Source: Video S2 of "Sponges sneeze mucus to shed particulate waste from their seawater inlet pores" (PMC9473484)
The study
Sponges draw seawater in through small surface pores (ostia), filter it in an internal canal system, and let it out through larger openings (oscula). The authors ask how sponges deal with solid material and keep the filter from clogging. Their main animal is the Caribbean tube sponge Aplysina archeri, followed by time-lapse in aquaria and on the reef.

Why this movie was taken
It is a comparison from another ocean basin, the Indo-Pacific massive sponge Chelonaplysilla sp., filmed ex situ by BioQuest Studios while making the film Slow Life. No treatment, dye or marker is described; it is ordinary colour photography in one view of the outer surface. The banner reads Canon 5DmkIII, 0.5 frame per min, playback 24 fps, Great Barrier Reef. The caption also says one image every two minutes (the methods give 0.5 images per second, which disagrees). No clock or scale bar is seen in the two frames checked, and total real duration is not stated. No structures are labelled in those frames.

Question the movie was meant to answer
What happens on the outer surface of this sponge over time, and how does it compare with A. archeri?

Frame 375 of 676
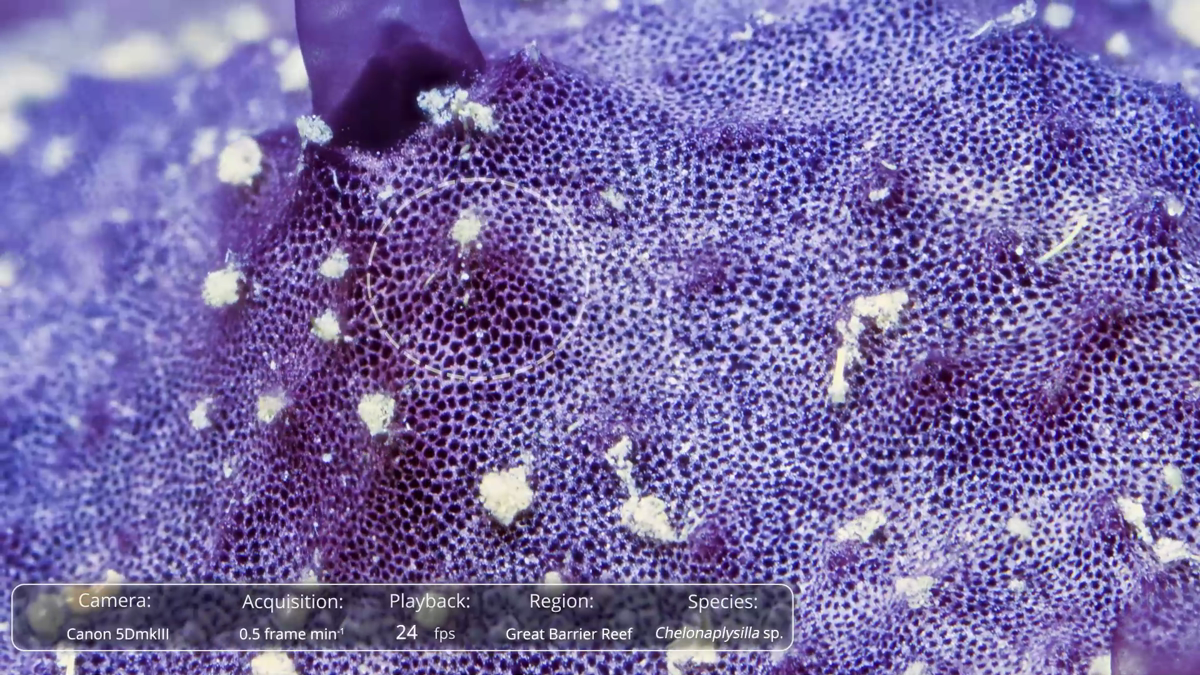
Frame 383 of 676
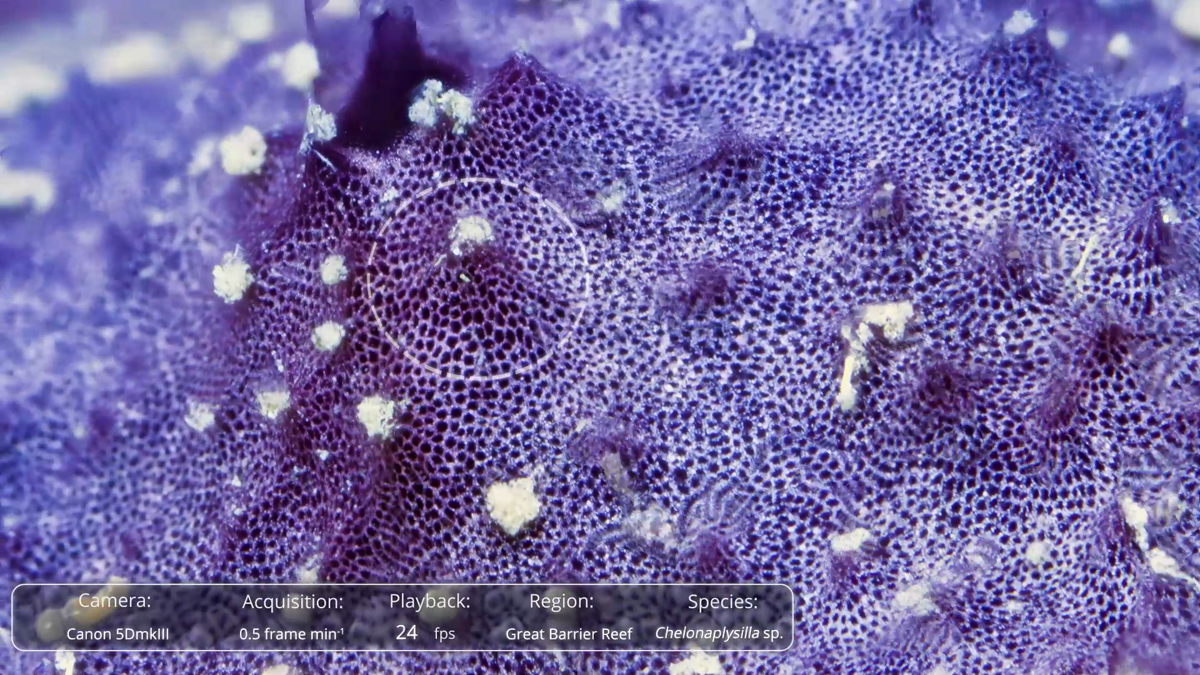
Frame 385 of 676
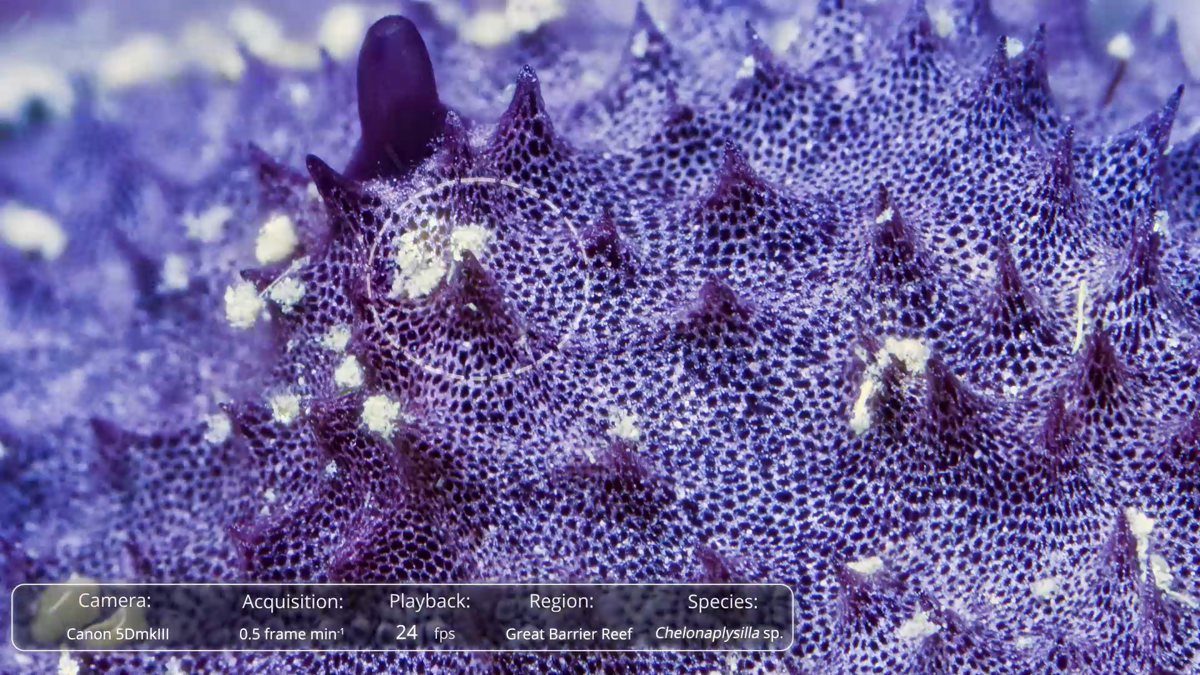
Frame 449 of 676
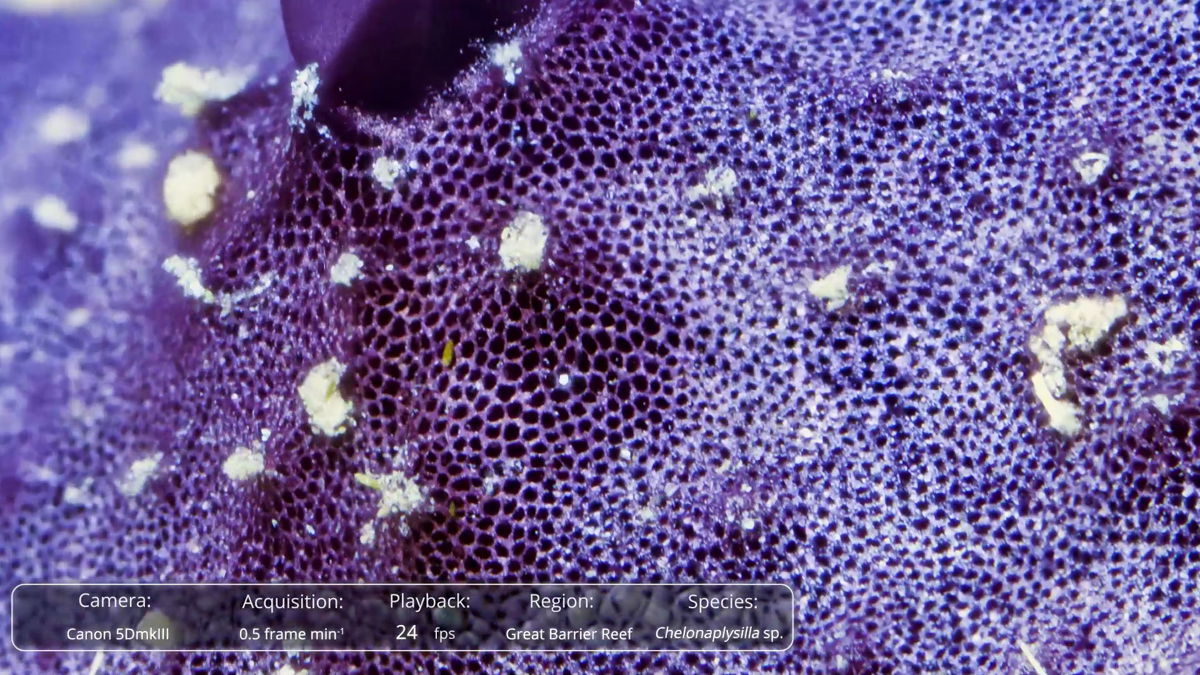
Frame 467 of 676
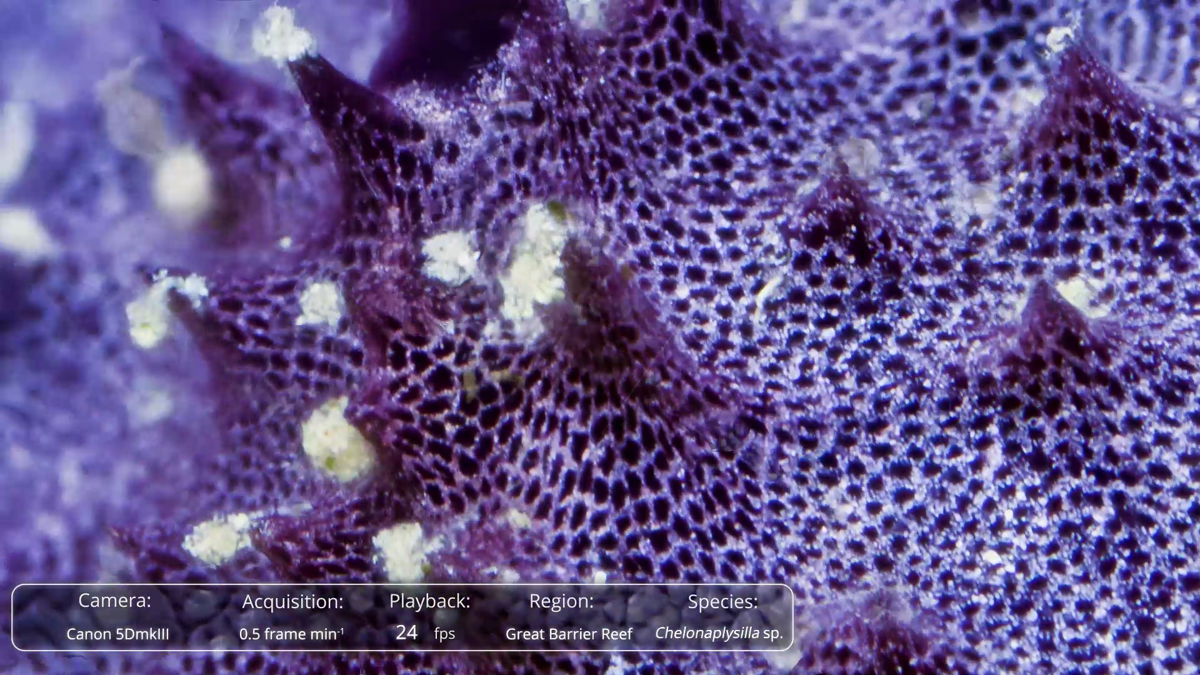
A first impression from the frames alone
Each conule may drain its own patch of ostia and refill at nearly the same spot. Seen: the small circled clump sits on the osculum side of the central conule (366 to 383). After clearing, grains gather and round up at about the same side (424 to 449), grow (463 to 501), are lost by 535, and a tuft re-forms by 651. Many small clumps are also spread fairly evenly over the slope at 145 to 157, and the contraction at 174 shows an evenly spaced conule array. Inference: the surface may be tiled into small catchments, each delivering mucus-bound waste to a fixed depot set by conule slope or fibre position. The depot seems to lie beside the tip more than on it. The background mentions no such tiling for this species.

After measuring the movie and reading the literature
Sponge bumps gather debris from around them
On one purple reef sponge, debris grains tend to creep toward nearby surface bumps and clump there, and three bumps were seen to refill after losing debris, much as the source paper reports for its main sponge; separate patches for every bump were not shown.

The sponge's skin rises into small cones (conules), and debris gathers on many of them. The first reader proposed that each conule drains its own patch of pores and refills at a fixed spot.

The test most against it comes first. Clumps returned to a just-shed depot more often than chance in one of three sets (6/26 against 1.2 expected); another was at chance (2/31 against 1.8) and the third had two clumps. The test for catchment edges cannot decide: tracks are short beside conule spacing, tips were marked by hand, and grains changed nearest conule no less than chance in the looser tracker.

Refilling does occur. The central conule lost its clump after the contraction at 321 and regained one by about 363, with the opposite side bare. A second 'clearing' is an editing cut at 399/401. Two conules labelled 'Junctions' also refilled by eye, so three of three annotated conules did, but they were not chosen at random.

Grains do tend to move toward conules. Time-coloured projections show star-shaped tracks. In three of three windows, grains headed toward the nearest tip (mean cosine 0.39-0.63; 116, 44 and 27 tracks), which shuffled frames did not reproduce. Directions agreed across the one contraction tested (0.72, 22 pairs; p=0.001 against random shifts with a looser tracker). Per conule, the looser tracker found more inward than outward tracks at 16 of 21, 9 of 11 and 6 of 7, yet not at the central conule (10/10, 3/6, 7/9), and it failed its shuffle control in two windows. New clumps sat near tips in two of four sets. The offset from the tip is clear only for the central conule; view angle or gravity could cause it.

So, in this one animal, many conules are local gathering points, incompletely emptied by contractions. What moves the grains is untested; mucus is not seen. Surviving clumps may anchor part of the repeat. Whole-surface tiling is unproven.

The source paper already reports the core: aggregation at mucus 'junctions' on conules and a new cycle after each contraction in A. archeri, with converging paths in Figure 1C. It says Chelonaplysilla behaves similarly, and this film circles its junctions. Video S1 shows regrowth at conules by eye. What is left is a measured inward bias and one-pair flow agreement in Chelonaplysilla. Searches found nothing closer, among openly licensed titles and abstracts only. Interest is low.

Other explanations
1. Passive settling upslope of cones. For: central depot and set A offsets lie up-left; shed clumps move down-image. Against: grains arrive from several sides, some from below; B and D offsets near zero. 0.1 as full explanation. 2. Oblique view displaces raised clumps up-image: may explain the offset, not separable in one view. 3. Surviving clumps anchor later debris. For: several persist through the 613 contraction, which is the one used for the flow repeat. Against: the central depot refilled from near zero. 0.35 for part of the repeat. 4. Editing or tracking artefact. The 399/401 splice explains one apparent clearing; the looser tracker is contaminated. The strict tracker gives no shuffled tracks in two windows but 44 against 116 in the first. 0.07 for the flow. 5. Inflow into ostia draws grains along: not tested, not excluded.

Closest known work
PMC9473484 (opened): nearest. Same: junctions at conules, converging paths (Fig 1C), renewed aggregation after each sneeze in A. archeri; similar behaviour stated for Chelonaplysilla. Left over: measured inward bias and cycle-to-cycle flow agreement in Chelonaplysilla, from one animal and one cycle pair; tiling untested by the paper and undecided here. PMC5694653 (opened, mucus passages): Ianthella basta traps sediment in mucus and sloughs it; no conule depots in the passages read. PMC12626907, PMC5457416, PMC4188633: abstract openings only, not opened; ciliated epithelia, sediment clearing and detritus shedding respectively.

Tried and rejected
White threshold picked up lattice struts. First clump repeat test (B 23/75) included false lattice clumps; replaced. Looser tracker produced 298/153/121 tracks against 719/186/92 shuffled; its counts are reported as weak. Time reversal gives the opposite sign almost by construction, so it is not used as evidence. Nearest-conule crossing not decisive: median track about 25 px, conule spacing about 80-120 px. Not run for lack of calls: per-conule counts with the strict tracker, a second cycle pair, central conule after 541, measured repeat in Video S1. Tips were hand-marked (10-30 px error possible). No real speeds: no scale bar in this movie and conflicting intervals.

